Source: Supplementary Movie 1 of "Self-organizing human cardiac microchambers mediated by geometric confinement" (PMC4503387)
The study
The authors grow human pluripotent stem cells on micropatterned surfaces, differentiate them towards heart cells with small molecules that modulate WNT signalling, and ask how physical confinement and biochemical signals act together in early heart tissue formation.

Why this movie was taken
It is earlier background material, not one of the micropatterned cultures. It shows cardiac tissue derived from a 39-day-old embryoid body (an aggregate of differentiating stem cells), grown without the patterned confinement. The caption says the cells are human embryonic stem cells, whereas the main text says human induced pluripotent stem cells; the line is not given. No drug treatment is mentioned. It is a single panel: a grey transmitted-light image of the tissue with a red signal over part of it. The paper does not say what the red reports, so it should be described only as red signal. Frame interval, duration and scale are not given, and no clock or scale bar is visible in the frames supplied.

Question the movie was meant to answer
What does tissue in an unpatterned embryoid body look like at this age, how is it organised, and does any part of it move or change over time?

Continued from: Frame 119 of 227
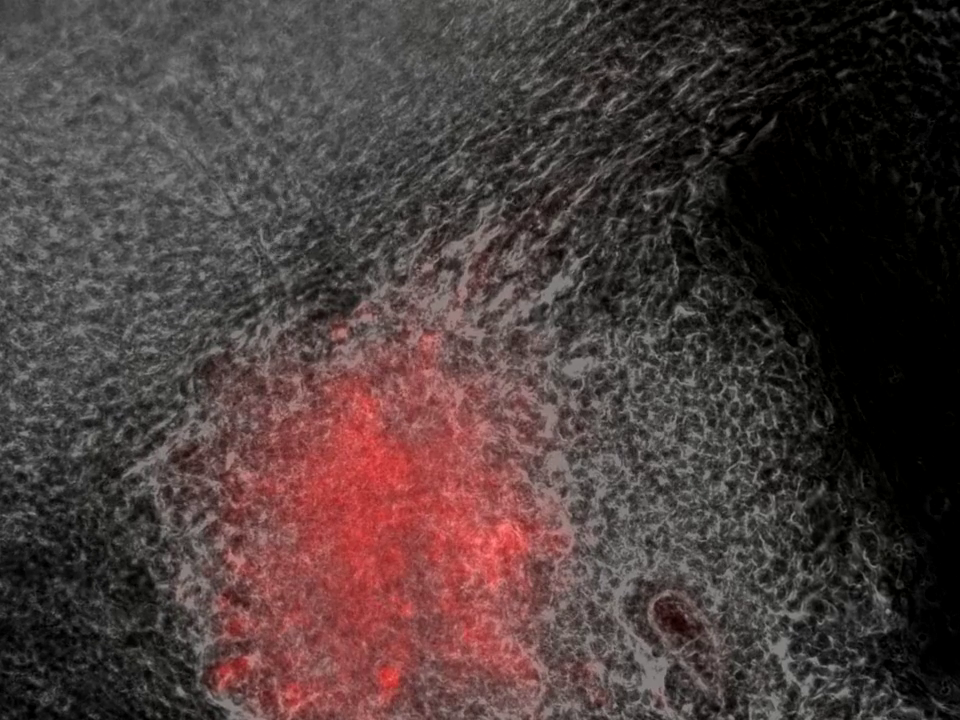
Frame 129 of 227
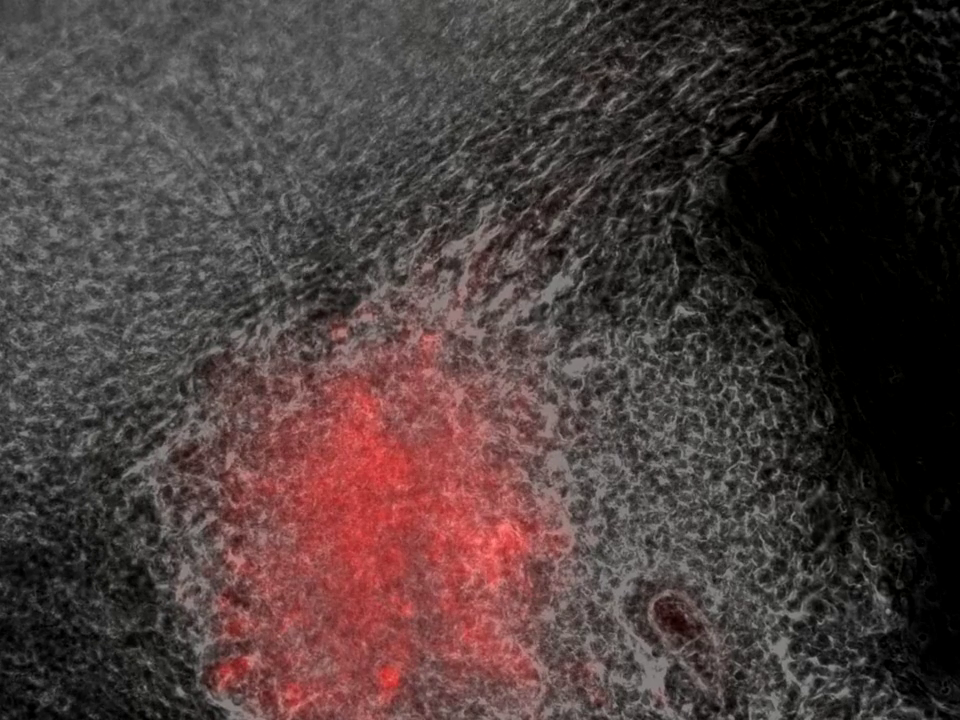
The tissue rests between its fourth beat and the next, with no visible contraction from frame 119 to 129. The margin opposite the cobblestone sheet and the base of the aligned band stay at their relaxed positions, and the dense tissue beside the band shows no twitch of its own.

The pause has lasted about 14 frames since the tissue recovered near frame 115, much like the earlier ones. No aftercontraction or early extra beat appears, so pacing and relaxation seem stable at this resolution, although calcium and voltage are not measured here. The contractile cells are probably relaxed with low cytosolic calcium while a pacemaking site drifts toward threshold. Nothing yet changes the prediction of an onset near frames 134 to 136.

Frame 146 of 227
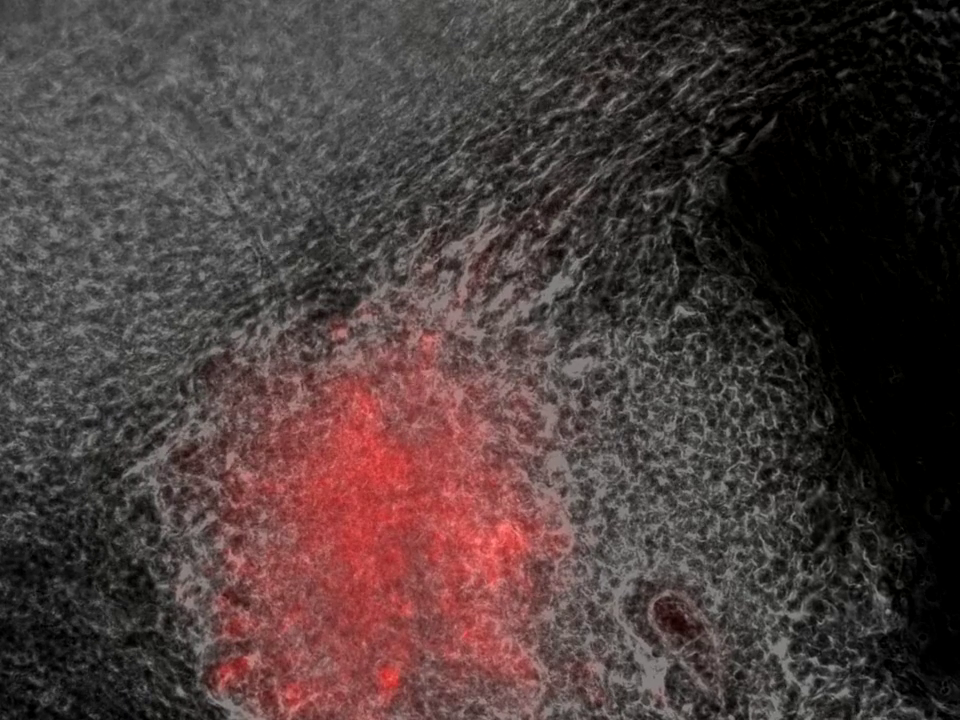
The labelled patch beats a fifth time, on schedule, so the rhythm has now held near 28 frames over four intervals, as expected if one dominant pacemaker drives a well-coupled group of cardiomyocytes. The tissue is relaxed at frame 132. At 135 the margin opposite the cobblestone sheet and the base of the aligned band have just begun to move inward, with about a tenth of their shift made. They are fully displaced at 137, about half recovered by 139, largely back by 142 and at rest by about 144 to 146.

The strongly labelled interior shifts much less than the margin, but it does shorten: its area shrinks by about 6% at the peak, against 7 to 8% nearer most of the margin. Small movement there therefore fits opposing pulls meeting at the centre, rather than contractile cells being confined to the edge. The tissue just outside the margin is stretched as the patch shortens. The rimmed structure barely shifts, and the red pattern stays fixed over the moving cells. The next beat should begin near frames 162 to 164.

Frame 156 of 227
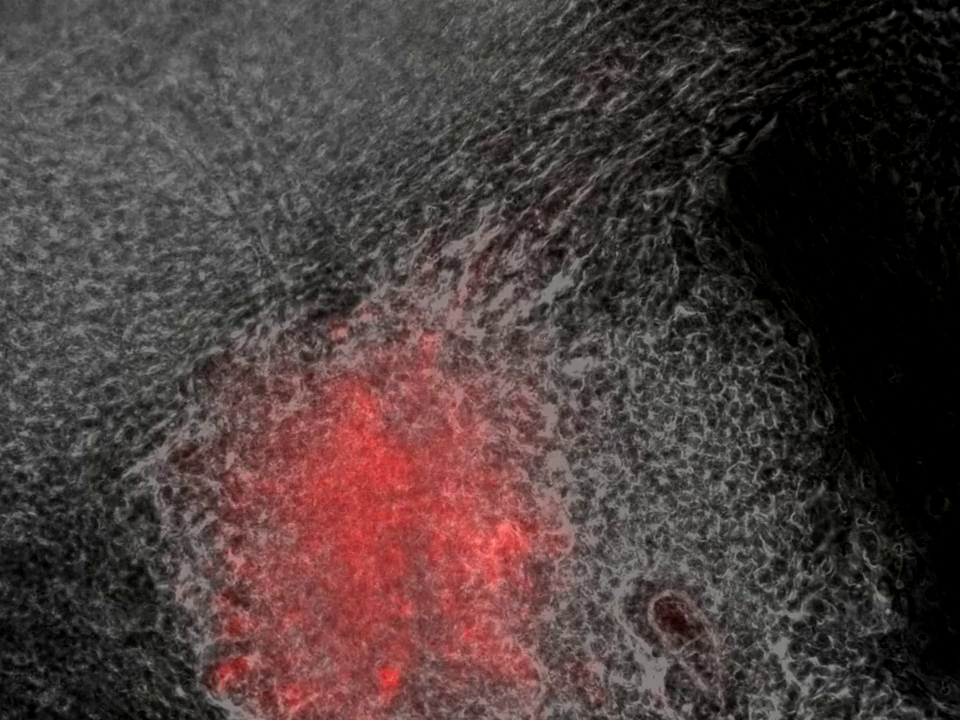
The tissue rests after its fifth beat, with no contraction visible from frame 146 to 156. The base of the aligned band and the margin opposite the cobblestone sheet stay at their relaxed positions, with none of the inward shift seen in each beat.

The patch returns to the same resting outline as after earlier beats, so repeated contraction has not visibly rearranged its cells or loosened their attachments. Junctions and matrix are probably carrying the load elastically, although slower remodelling could be missed in a movie of unknown duration. The red pattern is unchanged, but because it does not follow the cells it cannot show whether the labelled cells have changed. Nothing in this pause changes the expected onset near frames 162 to 164.

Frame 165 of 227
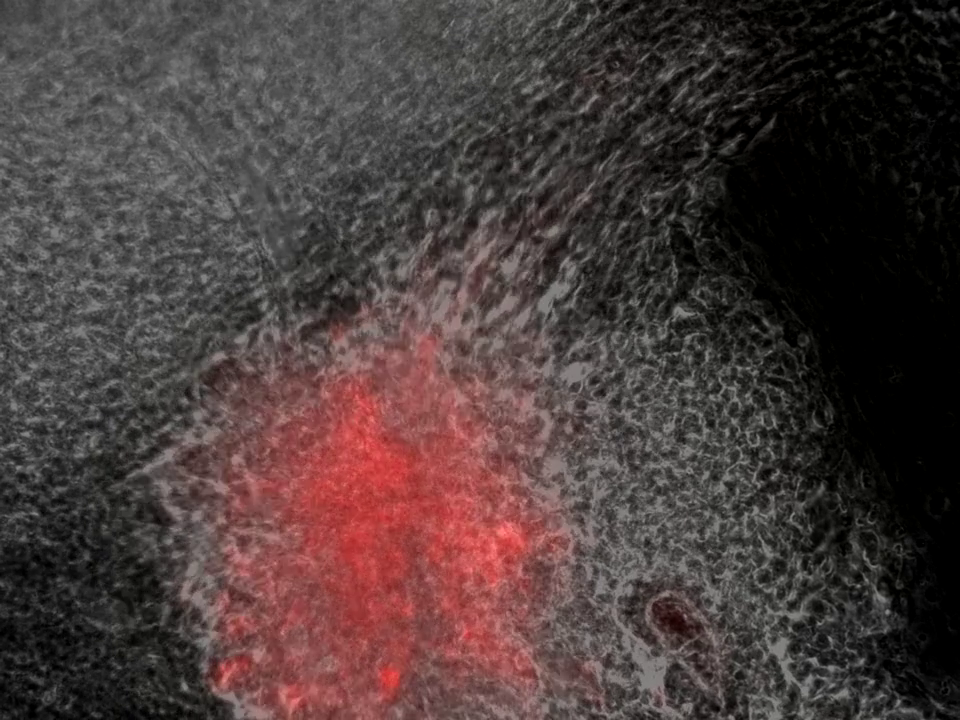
The labelled patch starts a sixth beat, so the pacemaker has kept close to its 28-frame rhythm over five intervals. The tissue is relaxed through frame 164. At 165 the margin opposite the cobblestone sheet and the base of the aligned band have made about 70% of their usual inward shift, while the end of the patch away from the band has made only about 40%. The cardiomyocytes here are caught well into shortening, with the far end lagging as before.

The dense tissue bordering the patch is drawn toward it, as in earlier beats, and is stretched next to the margin. A bright strand at the patch's outer corner lengthens and straightens, as a matrix or cell strand would when pulled taut. A narrow strip of the dense tissue also blurs, but that blur is an imaging effect and is no sign of local contraction. The rimmed structure and the far cobblestone sheet barely shift, so displacement reaches the neighbours unevenly. The strongly labelled interior again shifts least, and the red pattern stays fixed. Relaxation is not yet visible.

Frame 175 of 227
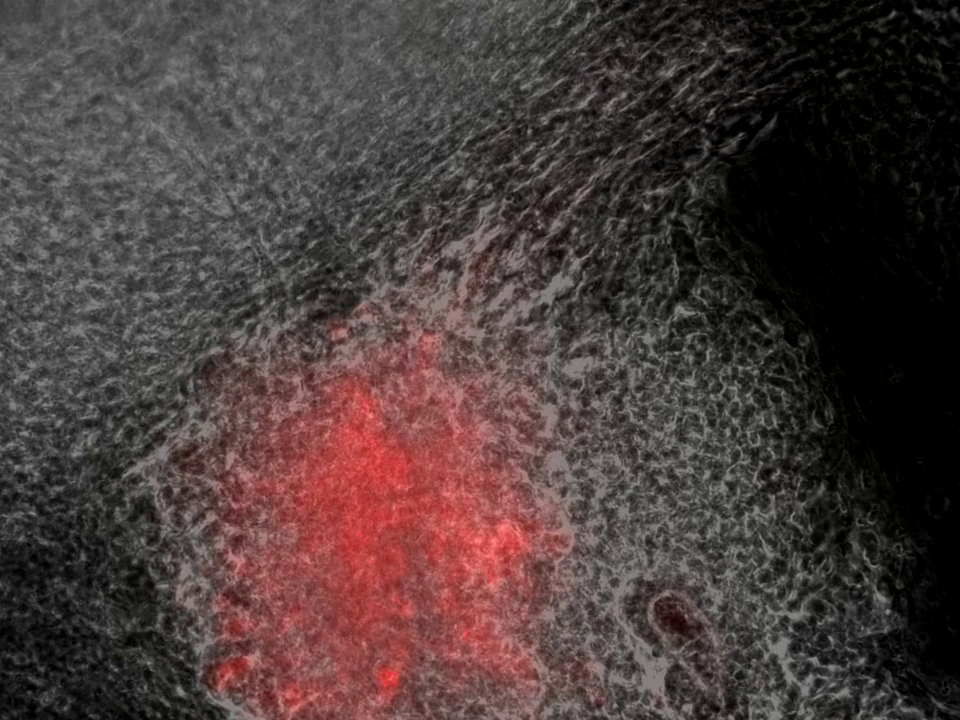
The labelled patch completes its sixth contraction and then relaxes to rest. Cells along the margin opposite the cobblestone sheet have moved slightly farther inward by frame 167 than at 165, and the end of the patch away from the aligned band has caught up to nearly its full displacement. By 169 only about a quarter of the margin's shift remains, while the far end keeps about half. The margin is almost back by 171, and the whole patch is settled by about 173. As in earlier beats, this return fits calcium being cleared and cross-bridges detaching while stretched surroundings recoil.

The strand at the patch's outer corner shortens back toward its resting form as the patch relaxes, which supports a strand loaded by contraction. The dense tissue returns with the patch and shows no separate twitch afterward, so it is probably pulled passively. The rimmed structure returns from a very small shift, and the red pattern stays where it was throughout. If the rhythm holds, the next beat should begin near frames 190 to 193.

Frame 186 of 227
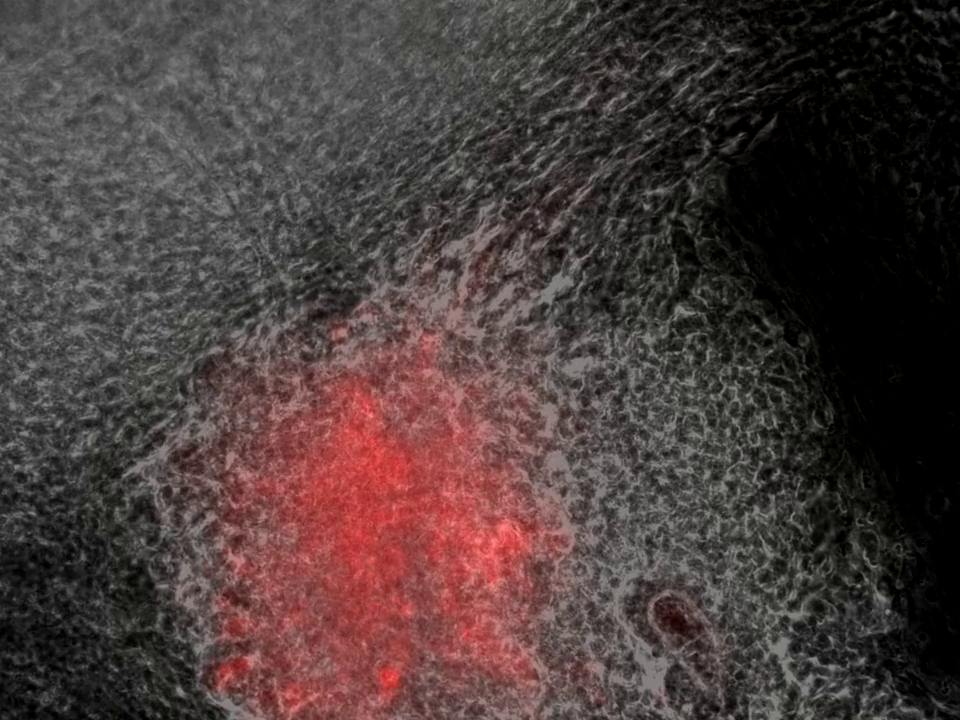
The tissue rests between its sixth beat and the next, with no contraction visible from frame 175 to 186. The base of the aligned band, the margin opposite the cobblestone sheet and the rimmed structure all hold still.

Faint oblique lines persist in the dense tissue beside the band while the patch is relaxed. This favours standing strands or folds over creases formed anew at each beat, although their composition is unknown. Such strands could passively transmit some of the patch's pull.

The pause has lasted about 13 frames since the tissue settled, with no early beat, so a single dominant pacemaker, probably drifting toward threshold, still fits best. The expected onset remains near frames 190 to 193.

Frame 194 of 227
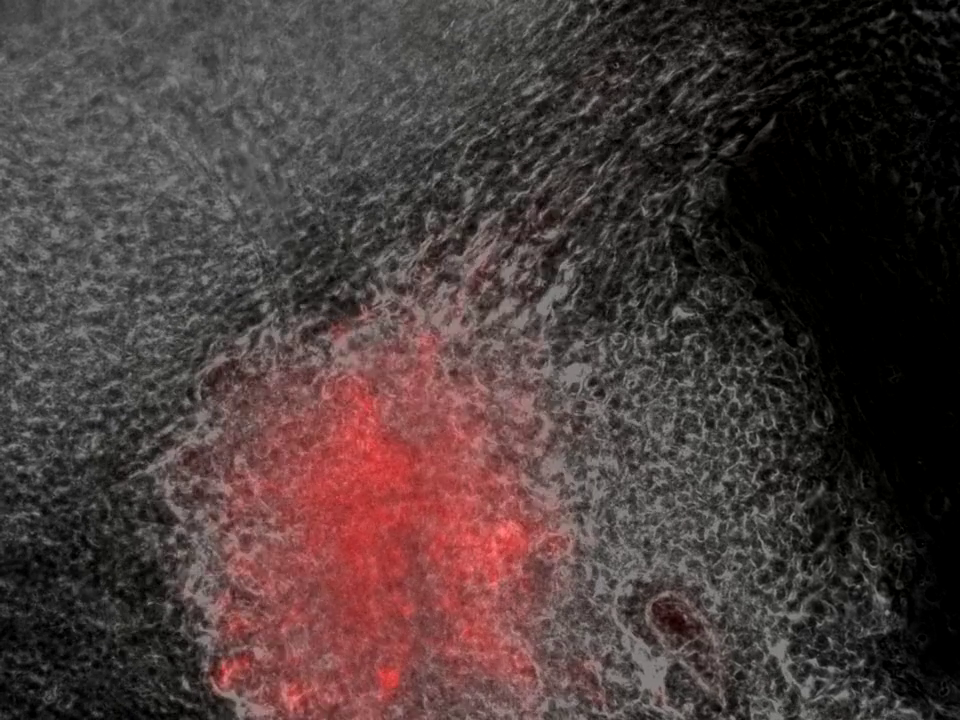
The labelled patch begins its seventh beat, still close to the 28-frame rhythm after six intervals, so the pacemaker shows no clear drift. The tissue is relaxed through frame 191. At 192 to 193 cells along the margin opposite the cobblestone sheet and at the base of the aligned band have made nearly a fifth of their inward movement, and at 194 they are fully displaced, by 3.5 to 4% of the patch's width. This abrupt start fits calcium release driving rapid sarcomere shortening in coupled cardiomyocytes.

The margin and the band's base start together at this resolution, so neither can be named as the origin. The end of the patch away from the band has hardly moved at 193 and is not quite fully displaced at 194. That lag has recurred in every beat, which fits excitation reaching this end last, so the pacemaking site is probably not there; slower mechanical loading remains possible.

The labelled interior shifts least because pulls converge on it, the rimmed structure barely moves, and the red pattern stays fixed. Relaxation is not yet visible.

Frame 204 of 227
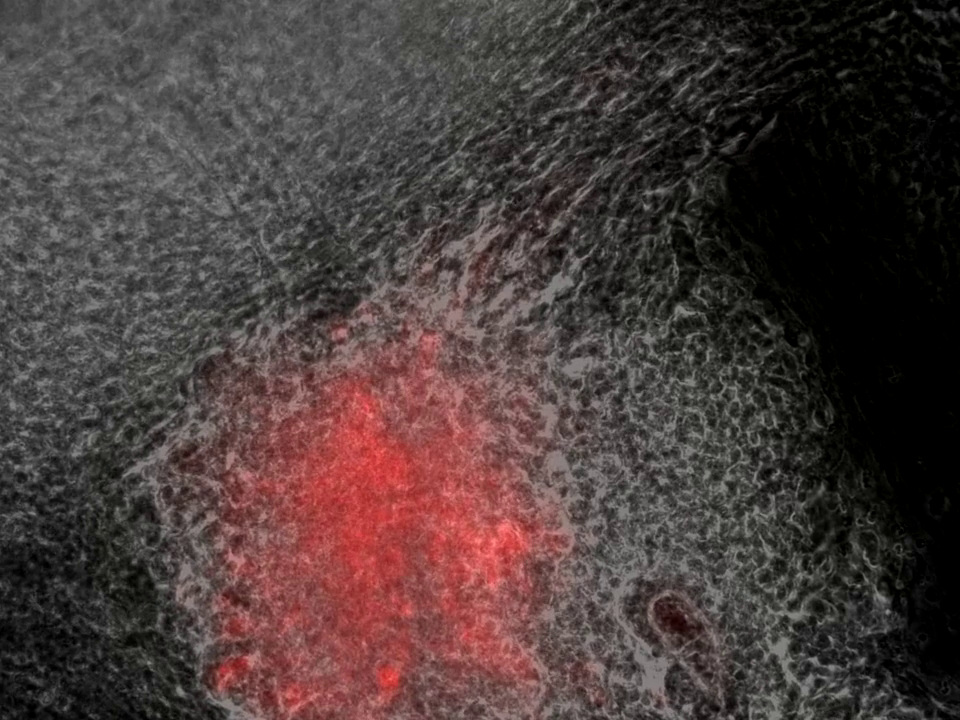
The labelled patch relaxes from its seventh beat, again more slowly than it contracted. At frame 196 the margin opposite the cobblestone sheet and the base of the aligned band still keep 40 to 50% of their inward shift, and the end of the patch away from the band keeps nearly 80%. By 198 less than a tenth remains at the margin and about a fifth at the far end, and the patch is at rest from about 201 to 204. This fits calcium being returned to stores and cross-bridges detaching while stretched tissue recoils.

Tissue beneath the upper tip of the strongly labelled interior also moves back outward, although the red tip itself keeps its place. The labelled area therefore overlies moving tissue, but a red image that does not follow the cells cannot show which of them carry the label or whether those cells generate force.

The rimmed structure returns from a very small shift. If the rhythm holds, the next beat should begin near frames 219 to 221.

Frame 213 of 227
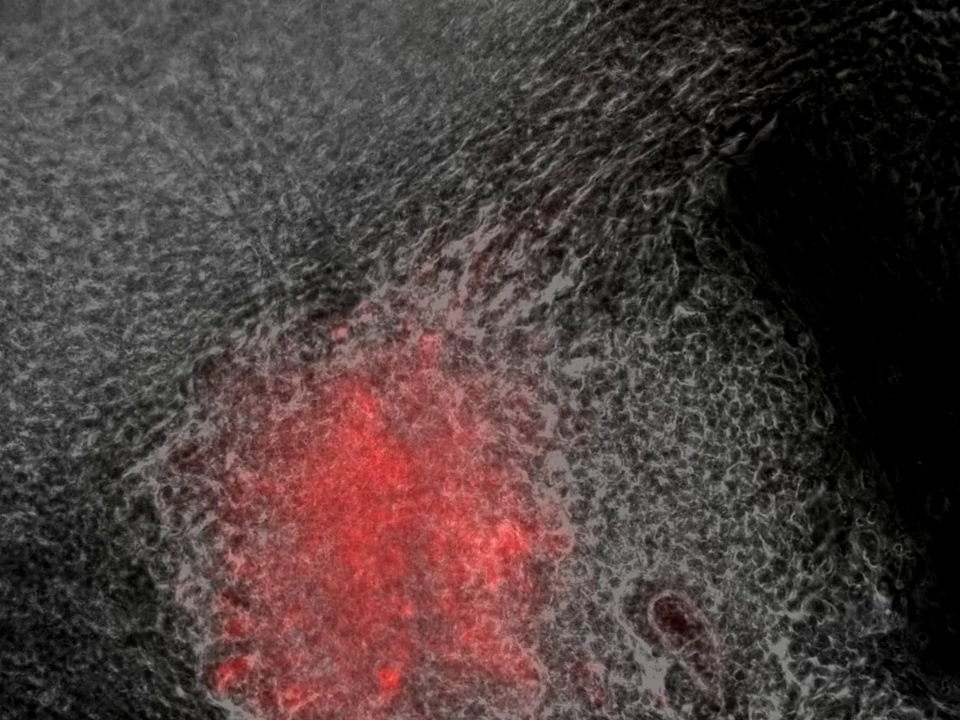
The tissue rests between its seventh beat and the next, with no contraction visible from frame 204 to 213. The patch margin and the base of the aligned band keep their relaxed positions, and the rimmed structure holds still.

The patch's resting outline matches the one it had before the first full beat to within a small fraction of 1% of its width, so seven contractions have left no measurable shortening or slippage. Faint oblique strands again remain in the dense tissue beside the band while the patch is relaxed, which supports standing structures rather than creases made by the beat.

This pause has lasted about 12 frames since the tissue settled, with no early or extra beat. A single dominant pacemaker, probably drifting toward threshold while coupled cardiomyocytes stay relaxed, still fits best. The red pattern is unchanged and uninformative about activity. The expected onset remains near frames 219 to 221.

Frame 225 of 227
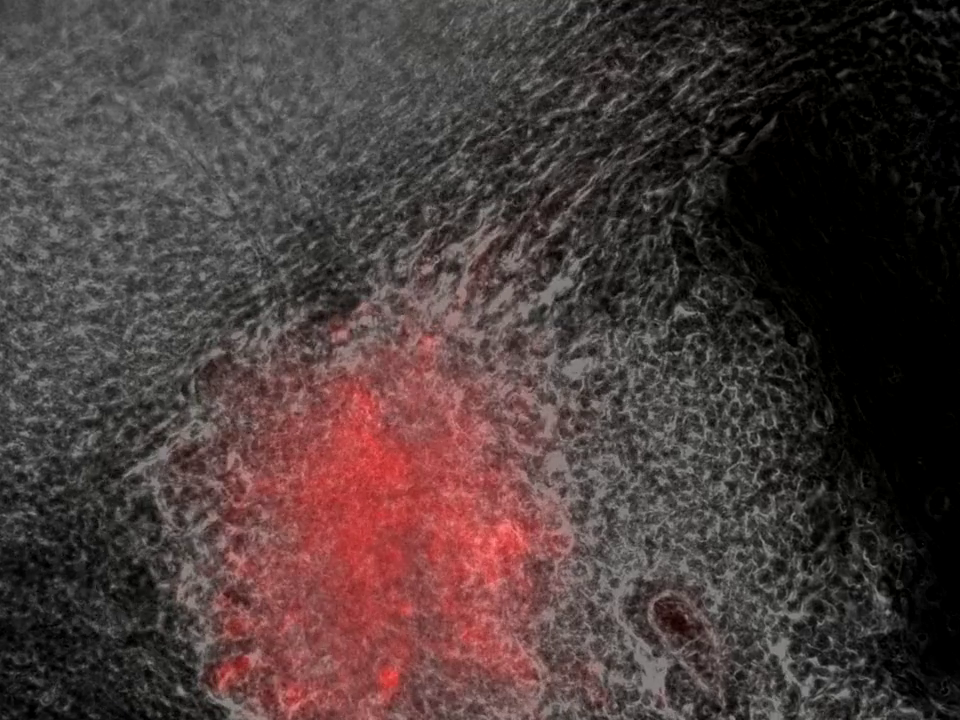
The labelled patch beats an eighth time, at about the expected moment, so the rhythm has averaged about 28.4 frames over seven intervals. This steadiness is best explained by one dominant pacemaker driving coupled cardiomyocytes. The tissue makes a barely detectable first movement at frames 219 to 220. By 221 the margin opposite the cobblestone sheet and the base of the aligned band are close to full inward displacement. About 60 to 70% of the shift remains at 223 and little more than a tenth at 225, as expected while calcium is being cleared and sarcomeres lengthen. Recovery is not yet complete.

The end of the patch away from the band lags once more, peaking near 223 and keeping about 30% of its displacement at 225. Tissue along the margin and band is drawn toward the patch while the rimmed structure barely shifts, and the red pattern stays fixed over the moving cells. This unpatterned tissue therefore combines a localised, spontaneously beating region with largely passive neighbours; which cells generate the force remains unresolved.

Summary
Unpatterned 39-day tissue contains a localised group of coupled, contractile cells, probably cardiomyocytes, that beats spontaneously and tugs on its neighbours unevenly. The first frames show a last trace of outward settling, perhaps the end of an earlier beat. The labelled patch then contracts eight times, first clearly displaced at frames 22, 51, 79, 108, 135, 165, 192 and 221. Intervals average about 28.4 frames, without clear drift or extra beats, which best fits one dominant pacemaker; only about half of the frames carry new images, so each onset is good to about two frames. At each beat the margin opposite the cobblestone sheet and the base of the aligned band move inward by 3.5 to 4% of the patch's width, reaching this within about two frames of clear movement and taking longer to return, as expected when calcium release shortens sarcomeres and calcium is then cleared. The end of the patch away from the band lags by about one to two frames every time. The tissue rests for roughly three quarters of each cycle and keeps no residual deformation. The near edge of the cobblestone sheet is drawn in slightly; its far part and the rimmed structure barely move. The red pattern stays fixed while cells slide beneath it, so it is probably a still fluorescence image laid over the transmitted-light movie. The last beat is still recovering at frame 225.

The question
The movie answers partly. Organisation is clear from frame 1: a labelled patch adjoins an aligned band of elongated cells, a cobblestone sheet with a rimmed structure, and denser tissue, and this layout persists in frames 64, 119 and 175. Change over time is also clear: the patch beats rhythmically, as in frames 51–58, 79–87 and 108–115 and across the whole kymograph, while rest frames match one another. Cell identity is not answered, because the red label is unidentified and no cardiac marker is shown. The movie cannot show whether the red signal changes over time, because the red layer does not follow the tissue. Beat rate and absolute displacement cannot be calibrated, and one embryoid body cannot show what is typical or what patterning would change.

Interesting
1. The base of the aligned band shortens with the patch, whereas farther along the band the tissue is stretched by about 5% at each beat, and the dense tissue beyond the opposite margin by about 7%. Contractile cells therefore probably extend into the band's base, and the rest is mostly pulled passively. The side of the patch facing the cobblestone sheet shortens little toward that sheet, which may explain why the sheet moves so little; stiffness is an alternative. Staining for troponin, vimentin and collagen, and cutting the band, would test this.

2. The strongly labelled interior moves less than its margin, but its area still shrinks by about 6%, so it is where opposing pulls meet rather than an inert core. Faint red signal also lies in the nearly still rimmed structure and along the band. Because the red layer is fixed, it cannot show calcium, and its match to force-producing cells is uncertain. Identifying the reporter, recording it live, and co-staining for troponin would resolve this.

3. The rhythm is steady, with long pauses, and the end of the patch away from the band moves last. One stable pacemaking site elsewhere in or near the patch is likely, but slow mechanical loading could also delay that end. Fast voltage mapping with a known frame interval could locate the site. Blocking HCN channels (the funny current) or ryanodine receptors could compare membrane and calcium contributions; in mouse stem-cell-derived ventricular-like cardiomyocytes each block slows beating (PMC6042741).

